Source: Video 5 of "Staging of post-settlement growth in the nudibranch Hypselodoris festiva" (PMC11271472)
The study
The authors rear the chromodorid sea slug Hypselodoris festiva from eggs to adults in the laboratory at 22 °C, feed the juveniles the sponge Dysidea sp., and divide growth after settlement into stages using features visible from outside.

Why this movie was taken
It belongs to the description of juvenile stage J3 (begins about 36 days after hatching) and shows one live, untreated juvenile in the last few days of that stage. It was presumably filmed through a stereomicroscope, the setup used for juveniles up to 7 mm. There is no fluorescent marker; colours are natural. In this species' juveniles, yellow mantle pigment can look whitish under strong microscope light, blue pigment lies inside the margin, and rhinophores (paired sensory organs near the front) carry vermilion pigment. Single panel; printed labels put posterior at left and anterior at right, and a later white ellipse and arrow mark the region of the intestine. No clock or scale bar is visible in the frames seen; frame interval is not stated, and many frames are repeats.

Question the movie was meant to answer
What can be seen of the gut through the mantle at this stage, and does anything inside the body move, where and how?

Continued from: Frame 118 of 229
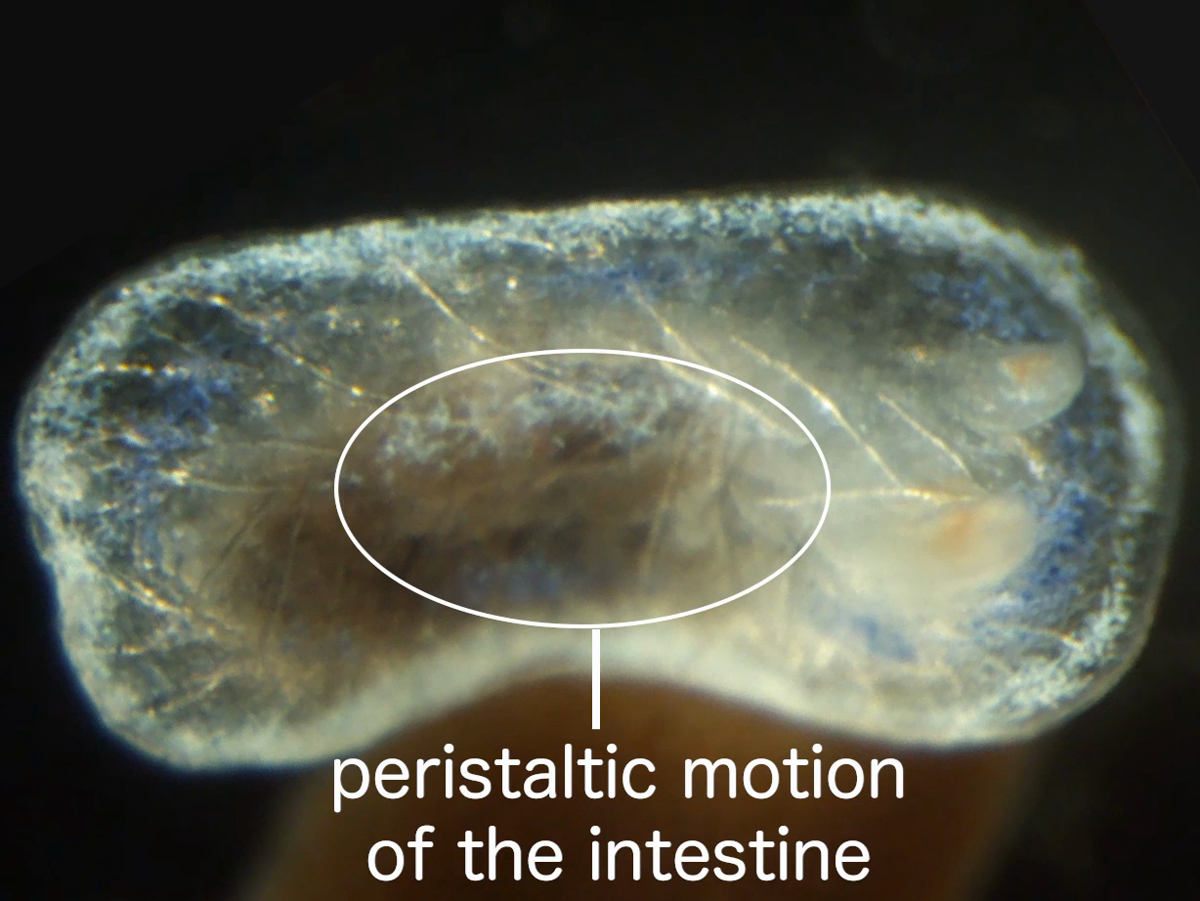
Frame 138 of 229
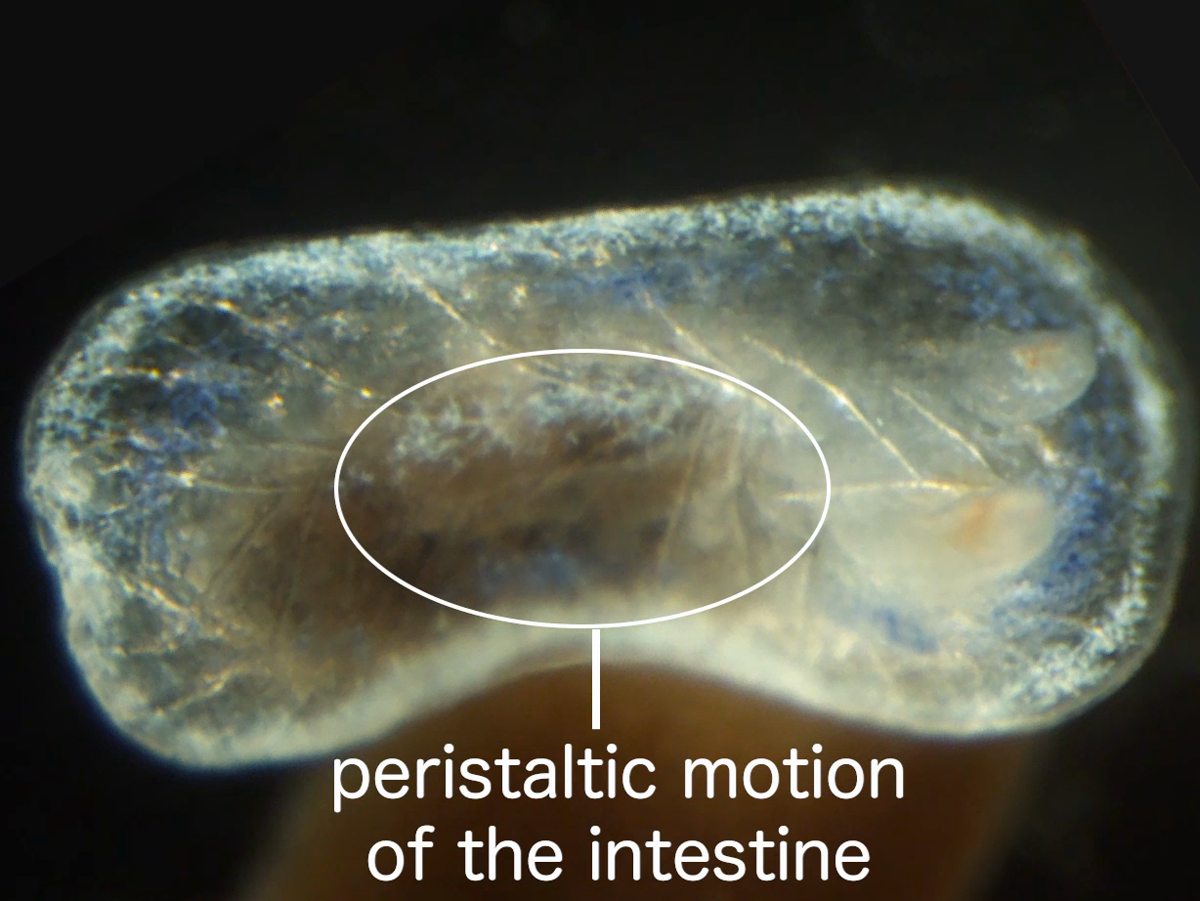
The juvenile squeezes its midbody and pushes its front part forward. Both flanks draw in, narrowing the trunk by about 4%, and a shallow flattening returns on the left side. The head rods and rhinophores advance about twice as far as the tail, and the front margin less than the head skin, so this is deformation on top of forward movement. Body-wall muscle probably narrows the trunk and drives blood toward the head. The head also keeps swinging toward its left, continuing the previous turn. The left rhinophore advances less than the right, as the turn predicts, and stays in place relative to the head skin.

This squeeze is a useful natural test for the gut. The midline limb's left edge keeps its smooth course although the trunk is being compressed, with only a thin dark line strengthening along it and paler patches on its right side, where the skin itself slides inward. Compression of this size does not by itself dent the intestine. No local constriction is seen, so the interval adds no direct evidence of peristalsis.

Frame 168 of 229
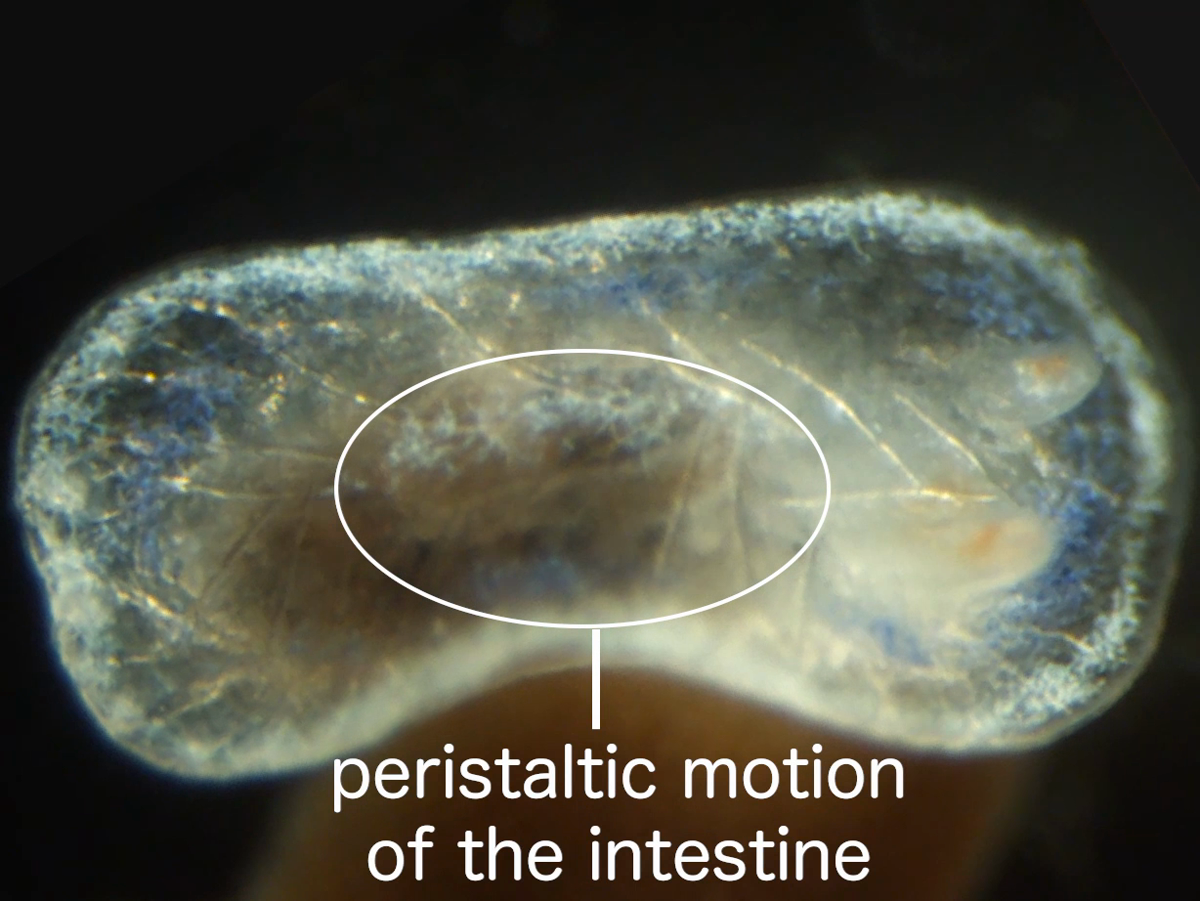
The juvenile gently reverses its turn, with head and tail both drifting toward the animal's right while the concave midbody edge moves less, so the bend deepens slightly. The head's swing comes mostly in the middle of the interval, around frames 150 to 160, and a small rearward shift of the whole body follows late. The trunk stays about as narrow as the preceding squeeze left it. Right-side body-wall muscle probably shortens a little while the left side yields. Both rhinophores swing with the head and hold their place in its skin. A thin, clear rim outside the front pigment probably reflects tilt of the mantle edge.

Within the intestinal region, the thin dark line between the whitish pigment and the midline limb strengthens at first, until about frame 150, and then fades again. The limb's left edge runs smoothly throughout, with no dent or narrowing. A slow sinking or tilting of the limb against neighbouring viscera explains this at least as well as muscle contraction, so the gut is still at rest as far as its outline shows.

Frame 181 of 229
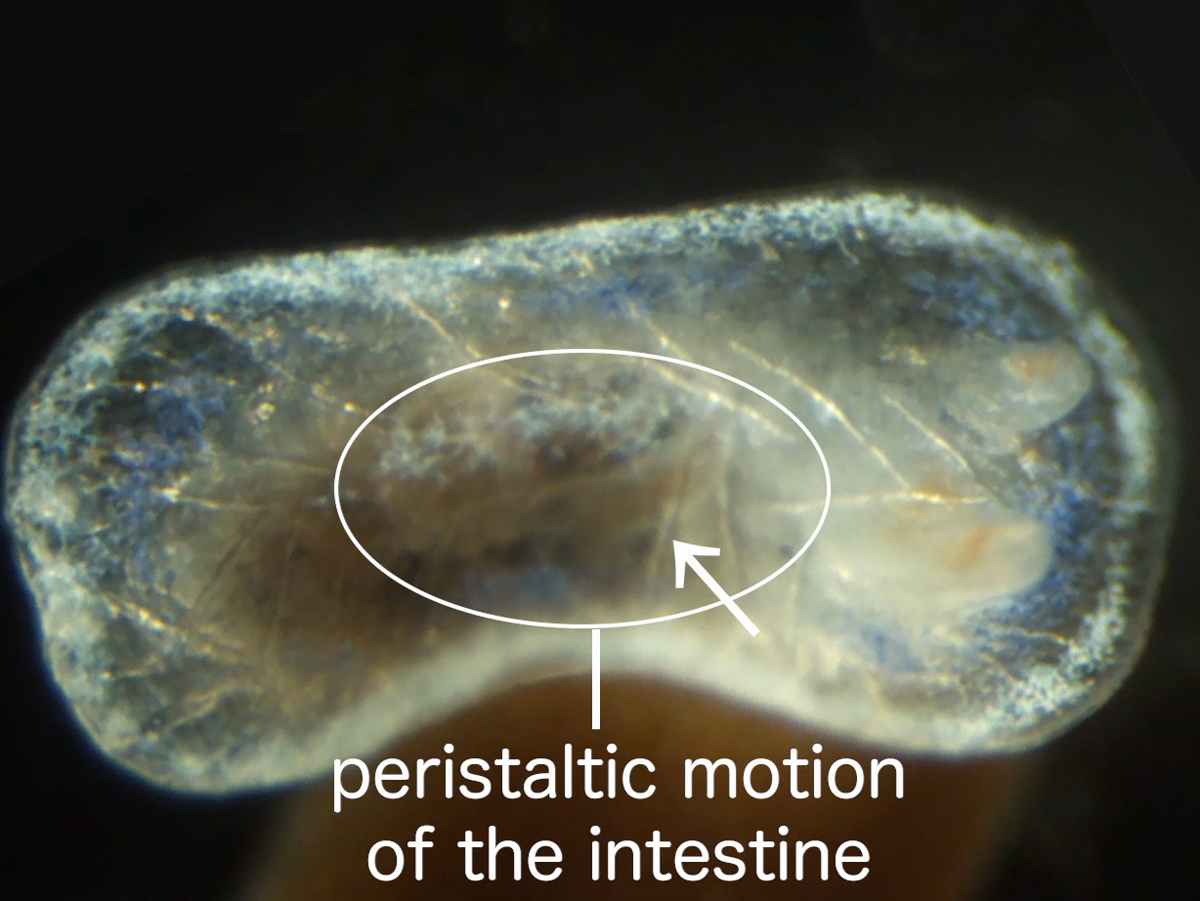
The juvenile shifts rearward by about 1% of its length, in uneven steps, and its tail swings to the right. Tail rim, back pigment, head rods, both rhinophores and front margin all move back by similar amounts, with hardly any change in trunk width. This is whole-body movement. Creeping backward on the foot, a pull by body-wall muscle or passive drift could each explain it. The rhinophores simply travel with the head skin, showing no separate extension or retraction.

The authors' arrow now picks out the front of the intestine's midline limb, just behind the bend, presumably where they see peristalsis best. It is also close to the place where the limb was dented near the start. In this interval the limb's left edge still runs smoothly there. The rear part of the limb darkens slightly, but so does the tissue around it, which fits tilt or depth better than a contraction. The arrow marks a site, not necessarily a direction of transport.

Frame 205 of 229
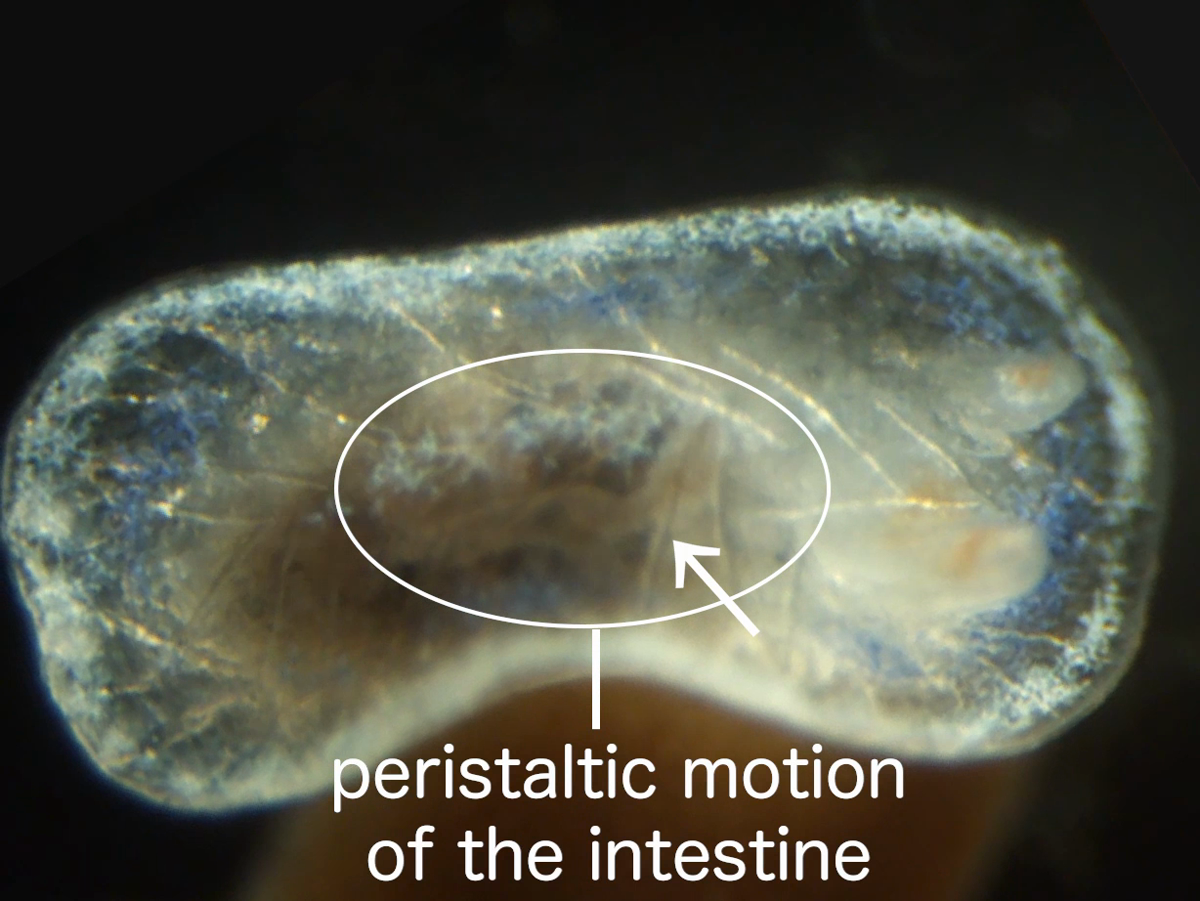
The intestine contracts at the arrowed site. Between frames 191 and 195 dark viscera appear in a notch on the left side of the midline limb, just behind its bend, and by 198 to 201 the notch reaches about a third of the limb's outlined width. The tissue on either side of it stands out as pale bulges, which gives the limb its wavy edge. Circular muscle probably tightens this short stretch while contents swell the neighbouring ones.

The timing separates gut from body. The juvenile had been shifting rearward and swinging its tail to the right until 191, then held almost still through 198, exactly while the notch formed; the tail's swing resumed only around 201. The whitish pigment above kept its pattern. Bending can therefore hardly have buckled the gut, and a contraction of the intestine's own muscle is the best explanation.

The site is nearly the same as that of the early dent, so this stretch squeezes repeatedly. The notch deepens in place and does not visibly run along the limb, so the direction of transport remains unread.

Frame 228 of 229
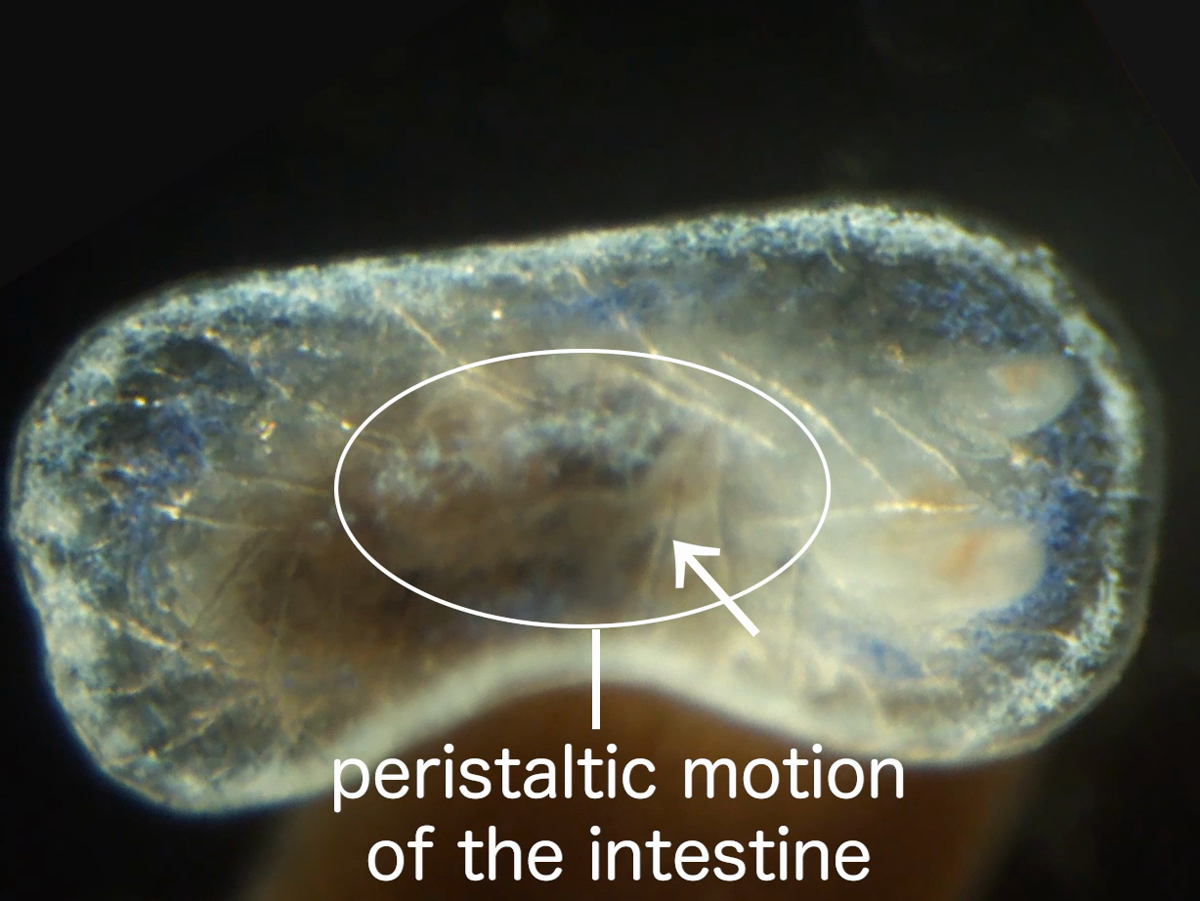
The intestine relaxes. The notch behind its bend becomes shallower from 205 to 208 and is nearly flat by 211, as the limb's left edge pushes back toward the whitish pigment; darker viscera remain beside it as softer patches. The episode lasted roughly 15 to 20 frames, much like the dent near the start. Just behind the old notch, the limb's left edge then shifts a little farther outward, which could be contents refilling the relaxed stretch, though tilt could also do it. The notch fades in place, so even here no wave is seen travelling.

The tail goes on swinging to the right until about 211, and then the animal is nearly still. Relaxation thus ran its course while the bending continued, just as contraction had begun while the body rested. At the very end the body shortens slightly, its tail rim edging forward and its front margin back, and the left rhinophore goes with the head.

Across the movie, the thin mantle reveals a beating two-part heart and an intestine that squeezes twice at one site. This fits the authors' peristalsis, but the direction of transport cannot be read.

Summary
The juvenile is a soft, fluid-filled body whose mantle is thin enough to reveal working organs. The authors trace the intestine as a hairpin behind the head, lying over brown viscera that are probably digestive gland, and place the heart over the rear of that mass. In gut generally, alternating muscle contraction and relaxation move the contents along; the heart drives the blood, and the body wall squeezes that blood to change the animal's shape.

No clock is shown, so times are frame numbers. Through the movie the heart's front and rear halves alternate. The animal turned its head to the right (1–38), drew the skin of its back rearward (about 45–81), moved forward with its head swinging left (98–138), narrowed its trunk by about 4% (118–138), then shifted rearward with its tail swinging right, in two bouts separated by a pause (about 161–191 and 201–211). The midline intestinal limb was dented twice behind its bend: at frames 11–25, and at 195–208, with the notch deepest near 201. Between these episodes no other dent was visible.

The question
Largely answered. The mantle shows brown viscera, the intestine's bend and midline limb, and the heart, although the intestine's full course relies on the authors' outline (frame 51) and its links to stomach and anus stay hidden. Two things move inside. The intestine squeezes locally at the front of its midline limb, near the authors' arrow; the second squeeze began while the body was almost still, and trunk narrowing at 118–138 made no dent, so gut muscle is a better explanation than bending. The heart beats, its two halves in opposite phase, about once every eight frames. New images arrive only every three or four frames, so the true rate could be faster. Each visible dent deepened and faded in place, so the direction and speed of gut transport remain unread.

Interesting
First, both gut squeezes occurred at nearly the same site and lasted about 15 to 20 frames, with onsets some 184 frames apart. A fixed spot could mean a standing, mixing contraction or a valve-like ring, rather than a travelling wave; alternatively the wave may pass out of view beneath pigment. The recurrence is clear, the meaning uncertain. Longer, faster filming of juveniles fed dyed sponge would show whether contents pass the site, and in which direction.

Second, the heart offers an internal clock. Each squeeze spans about two apparent beats, while the beat continues through rest and movement. The alternation is strong, but its true rate is uncertain because of the sparse images. Filming several times faster would settle it and would show whether gut contractions or creeping change the heart rate.

Third, slender bright rods slant across the mantle and keep their shape as the skin deforms. They could be spicules; in some dorids the body-wall spicules are calcium carbonate (PMC13096479). Muscle or connective-tissue strands are possible. Similar thin rods appear in the authors' film of a J4 juvenile, so they may persist. Their presence is clear, their identity only moderately likely. Polarised light, acid treatment of fixed animals and phalloidin staining would tell mineral from muscle.

